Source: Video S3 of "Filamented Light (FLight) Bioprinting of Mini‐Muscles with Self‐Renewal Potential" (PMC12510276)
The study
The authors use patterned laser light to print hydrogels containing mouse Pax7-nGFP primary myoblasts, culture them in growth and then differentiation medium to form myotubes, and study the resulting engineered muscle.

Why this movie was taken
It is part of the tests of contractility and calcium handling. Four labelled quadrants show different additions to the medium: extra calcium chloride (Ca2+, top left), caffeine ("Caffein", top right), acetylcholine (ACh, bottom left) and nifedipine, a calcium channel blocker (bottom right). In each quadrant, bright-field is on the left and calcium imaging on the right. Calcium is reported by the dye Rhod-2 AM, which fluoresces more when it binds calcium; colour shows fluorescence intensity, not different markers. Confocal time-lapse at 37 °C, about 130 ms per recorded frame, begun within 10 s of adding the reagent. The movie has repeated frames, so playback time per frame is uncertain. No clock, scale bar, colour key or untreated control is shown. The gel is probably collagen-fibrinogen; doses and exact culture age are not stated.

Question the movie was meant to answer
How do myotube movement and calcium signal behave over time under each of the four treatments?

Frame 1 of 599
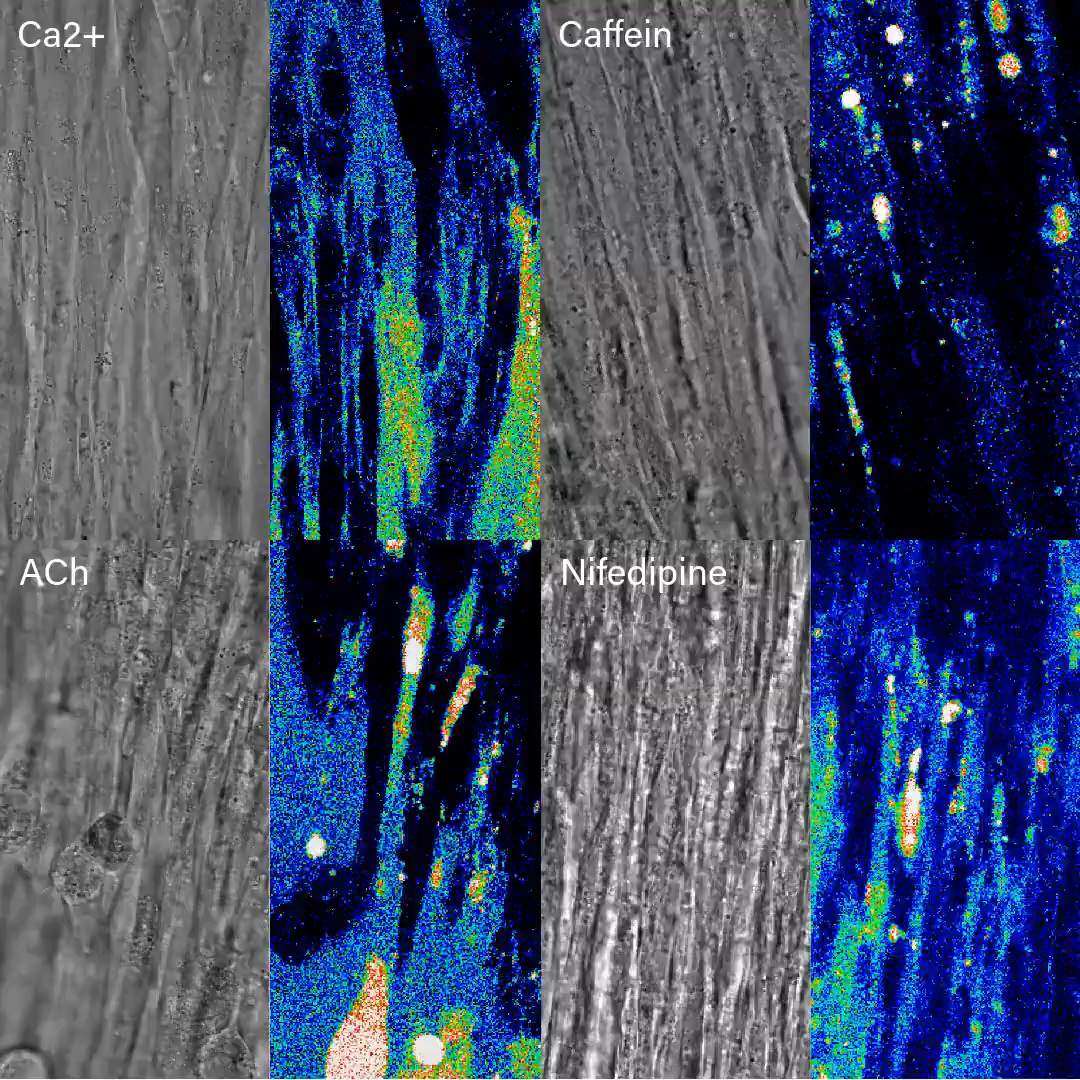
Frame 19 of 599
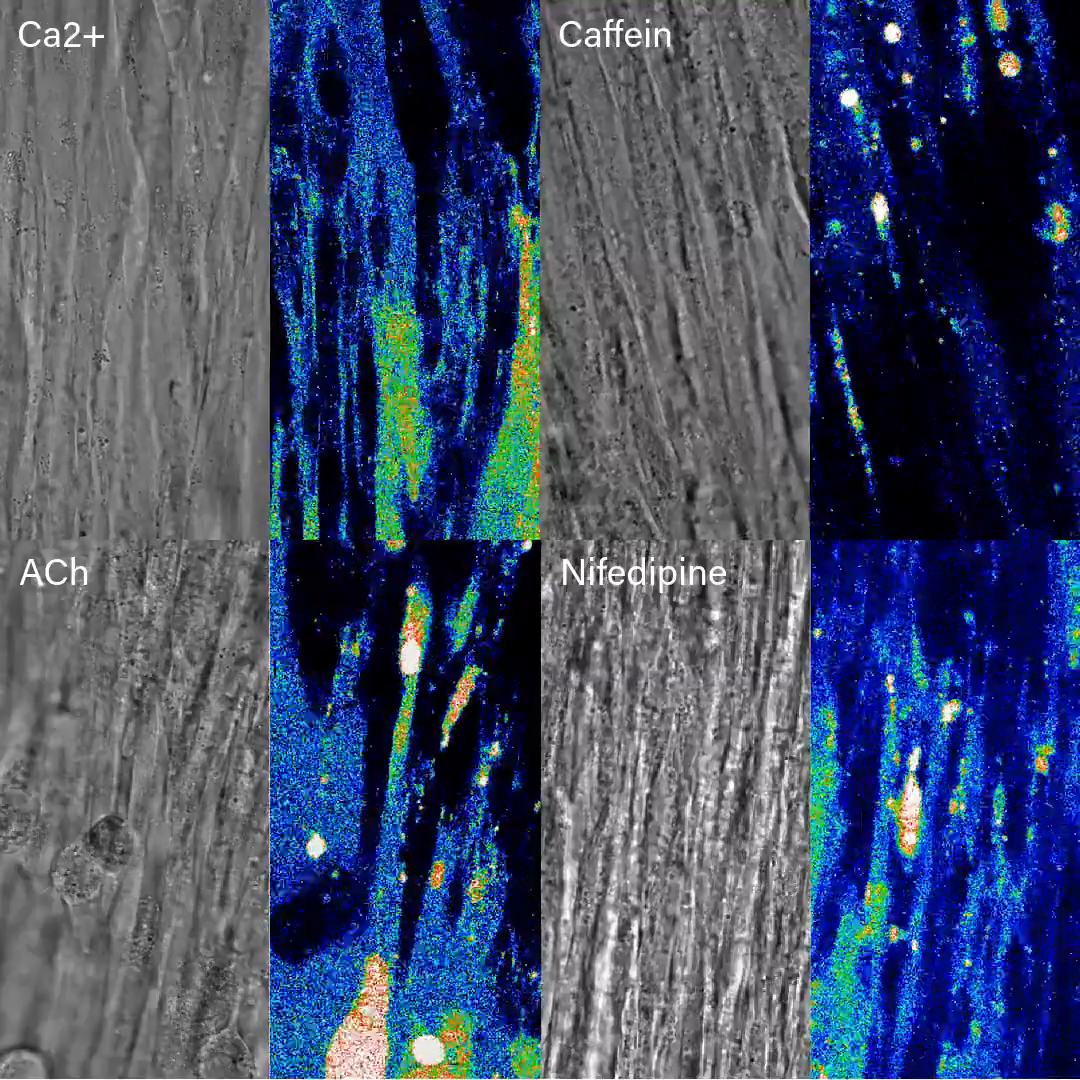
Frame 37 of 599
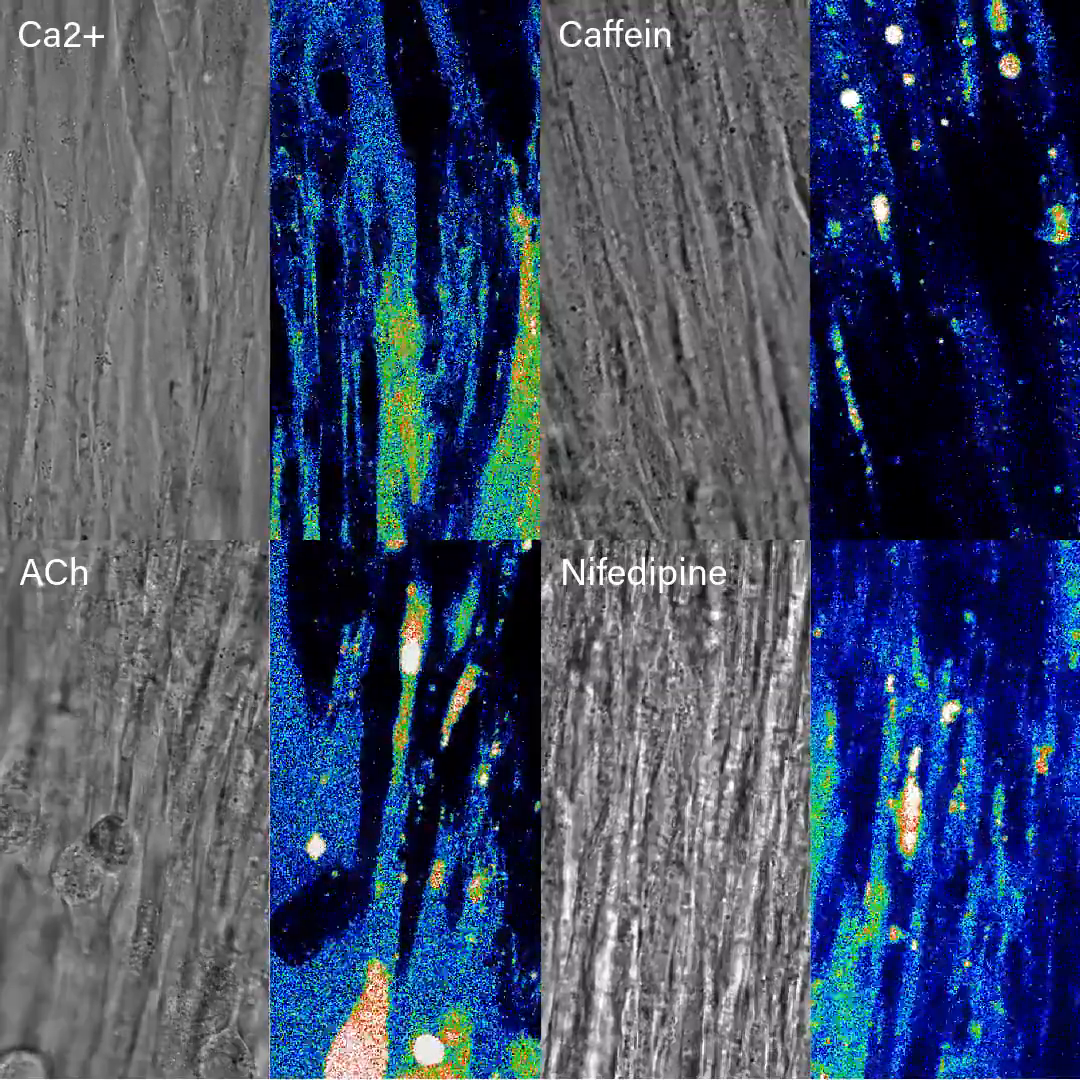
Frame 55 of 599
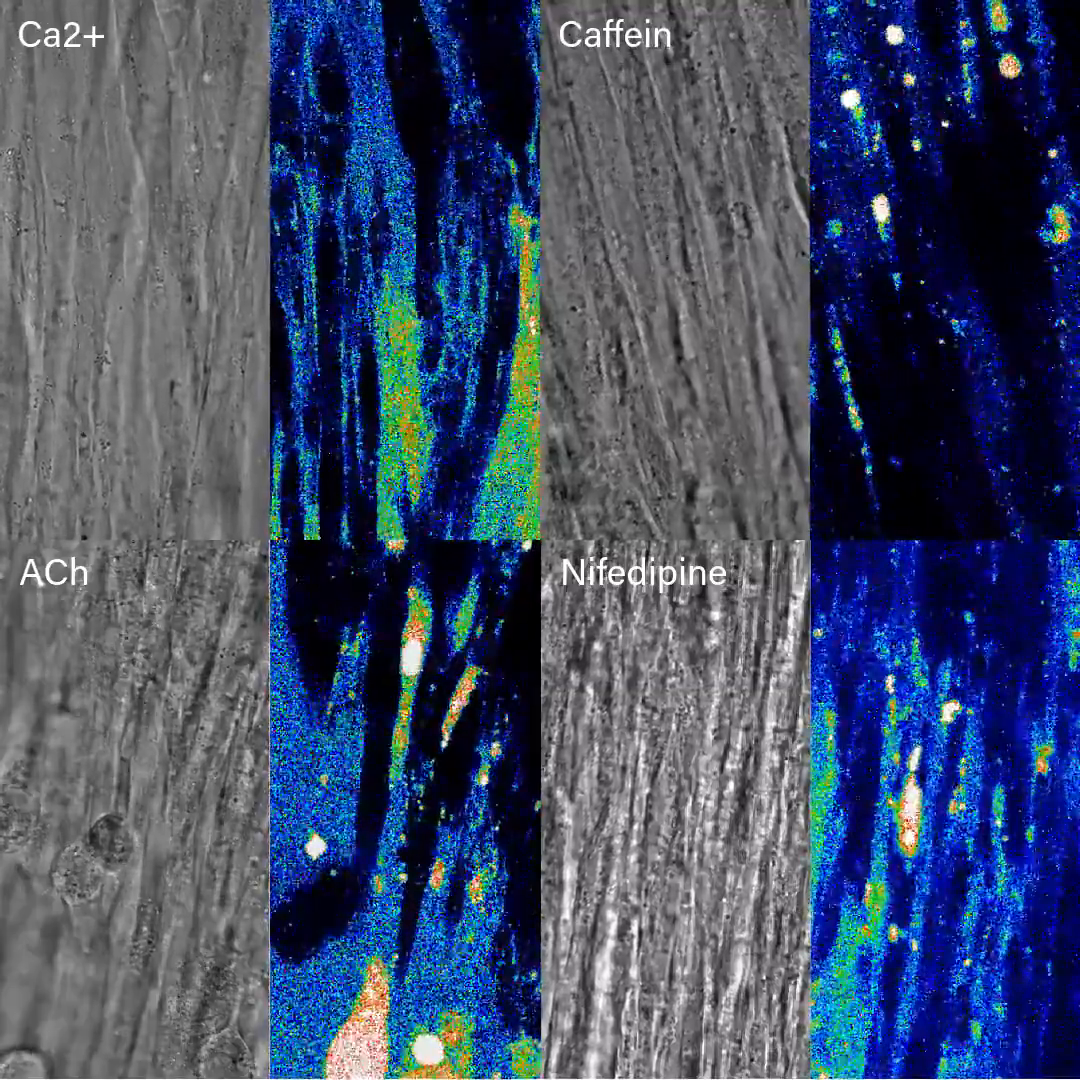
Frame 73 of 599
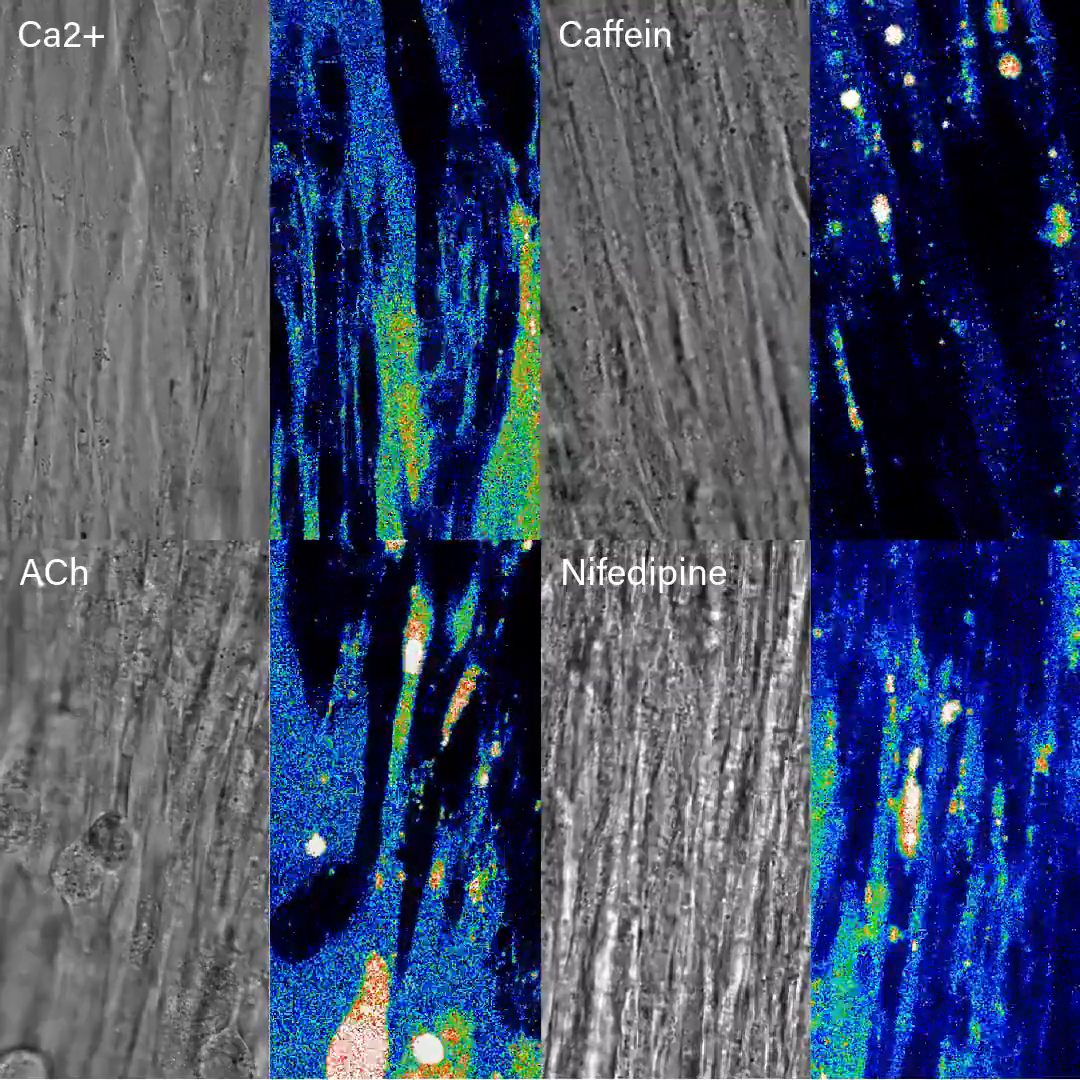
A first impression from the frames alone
The cells that contract most are among the dimmest with Rhod-2, and the brightest hardly contract. Seen: in three separately treated fields the strongest movement lies in dim or dark cells, while broad bright myotubes and saturated bodies stay nearly still. Established: calcium indicators of this type bind calcium and can buffer it, and Rhod-2 AM can accumulate in mitochondria. Inference: heavy loading may damp transients and contraction, bright cells may be stressed or calcium-loaded and no longer fire, or healthy active myotubes may load poorly. Any of these would bias the assay against detecting calcium in the working cells.

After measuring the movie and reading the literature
Dye brightness does not predict muscle cell movement
In lab-grown mini-muscles the strongest movement lies in dim cells in two of the four treated fields, but no field shows a general rule that brighter cells move less, and in an untreated field a stained, contracting strip shows clear calcium flashes.

The causal question, whether dye load silences cells, cannot be tested on these files: there is no before-dye recording, dose series, viability stain or second sensor. What can be tested is the pattern. I measured bright-field motion and calcium brightness in every distinct frame (161 of 599).

Locally the first reader is partly right. With added calcium, the most mobile strip is about half as bright as the rest, and the bright cell at the right edge is nearly still. Under caffeine the moving strip is almost dark, but so is the field.

As a rule the pattern fails. Brightness and motion are unrelated with calcium and caffeine (+0.03, +0.09) and positively related with ACh and nifedipine (+0.25, +0.42): 0 of 4 treated fields are negative. Twenty of 33 bright objects move more than their field's median, 13 of 24 in the three fields named. In ACh a large bright region shifts its edge about 17 px in step with contraction (r=0.84), and the moving zone is brighter than its surroundings.

Some measurements lean the other way. None of the 33 bright objects reaches the top tenth of motion, 8 lie in the lowest fifth, and the brightest pixels are scarce in the motion zone in three of four treated fields, though not beyond what shifted maps give. A weak tendency, or one limited to a few cells, is not excluded; one contracting strip per field gives little power.

Video 2, untreated, is the only other testable movie opened. Its moving strip is brighter than the rest and shows strong brightness changes, so this dye can report a working strip. After allowing for distance from the strip, its correlation is -0.09, within the null. Videos 1 and 6 are bright-field only.

Dark does not always mean unloaded: transmitted light collects several depths and the display clips dim pixels. In the calcium field, though, fluorescent texture moves with bright-field (r=0.88), so the dim structures there are in plane.

The best reading is that the impression comes from where each field's contracting strip happens to lie, with neighbours probably dragged along, plus some near-still bright bodies. That is inference.

The passages I read do not raise brightness against movement; Fig. 4e plots transients with contraction under calcium and caffeine, and Fig. S13 shows no calcium. Rhod-2 weakening contraction is established in heart cells (PMC10659987). Only its untested extension to this muscle would be new.

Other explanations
1. Dye buffering or toxicity weakens the most loaded cells (about 10% as cause of the local pattern). For: Rhod-2 lowers heart-cell shortening with dose (PMC10659987); the recipe is about 9 uM for 1 h (my arithmetic); 0 of 33 bright objects in the top tenth. Against: no negative relation in any treated field; a bright ACh region moves. Brightness is not a measure of dye load.
2. Optical section and display clipping (about 10%). For: transmitted light integrates depth; caffeine 42% black pixels in the field, 25% in the strip; dark-pixel fluorescent motion only 0.66 px. Against: Ca2+ fluorescent texture moves with bright-field, r=0.88.
3. Saturated bodies and some bright cells are stressed or calcium-overloaded (about 15%, only for the 8 of 33 near-still objects). For: the brightest Video 2 pixels hardly flicker (0.009 vs 0.107 in the motion zone). Against: saturation would flatten them too; they still move (sd 1.38 px vs 1.05 px in dark pixels). No viability dye.
4. Mitochondrial Rhod-2: not testable here.

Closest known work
PMC10659987 (opened, passages) is nearest: fura2, Fluo-4 and Rhod-2 impair cardiomyocyte contraction with dose, and contraction correlates negatively with fluorescence signal-to-noise, particularly for fura2 and Fluo-4. Same: the proposed principle, including Rhod-2. Different: heart cells, controlled doses, signal-to-noise rather than resting brightness. Left as new: only an untested transfer to engineered skeletal muscle. Not opened, search abstracts only: PMC4337710 (human myobundles, force correlates positively with GCaMP6-reported calcium response) and PMC6028913 (review of chemical dye toxicity in cardiomyocytes).

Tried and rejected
Runs that failed: a check (memory), a check (no output); redone in checks. Texture as confound: -0.13 to -0.24 with motion, too weak to make the pattern. Distance from the strip as confound: correlations stay zero to positive in treated fields, -0.09 in Video 2. Transient ratios in 9-px blocks exceed 1.5 mostly in dim blocks, likely shot noise; not used. Contraction-locked brightness in the caffeine strip (r=0.74 at zero lag, p95/p5 1.14) may be a transient or residual motion; unresolved at about 130 ms. Video 2 motion-zone brightness does not follow absolute displacement at any lag (|r| <= 0.17) although it follows signed motion (0.76, best of 7 lags), so locking there is weaker than the size of the flicker suggests. Caffeine object centroids give a mixed picture: a saturated body that flow ranks low moves 0.80 px sd against 0.42 px in bright-field.

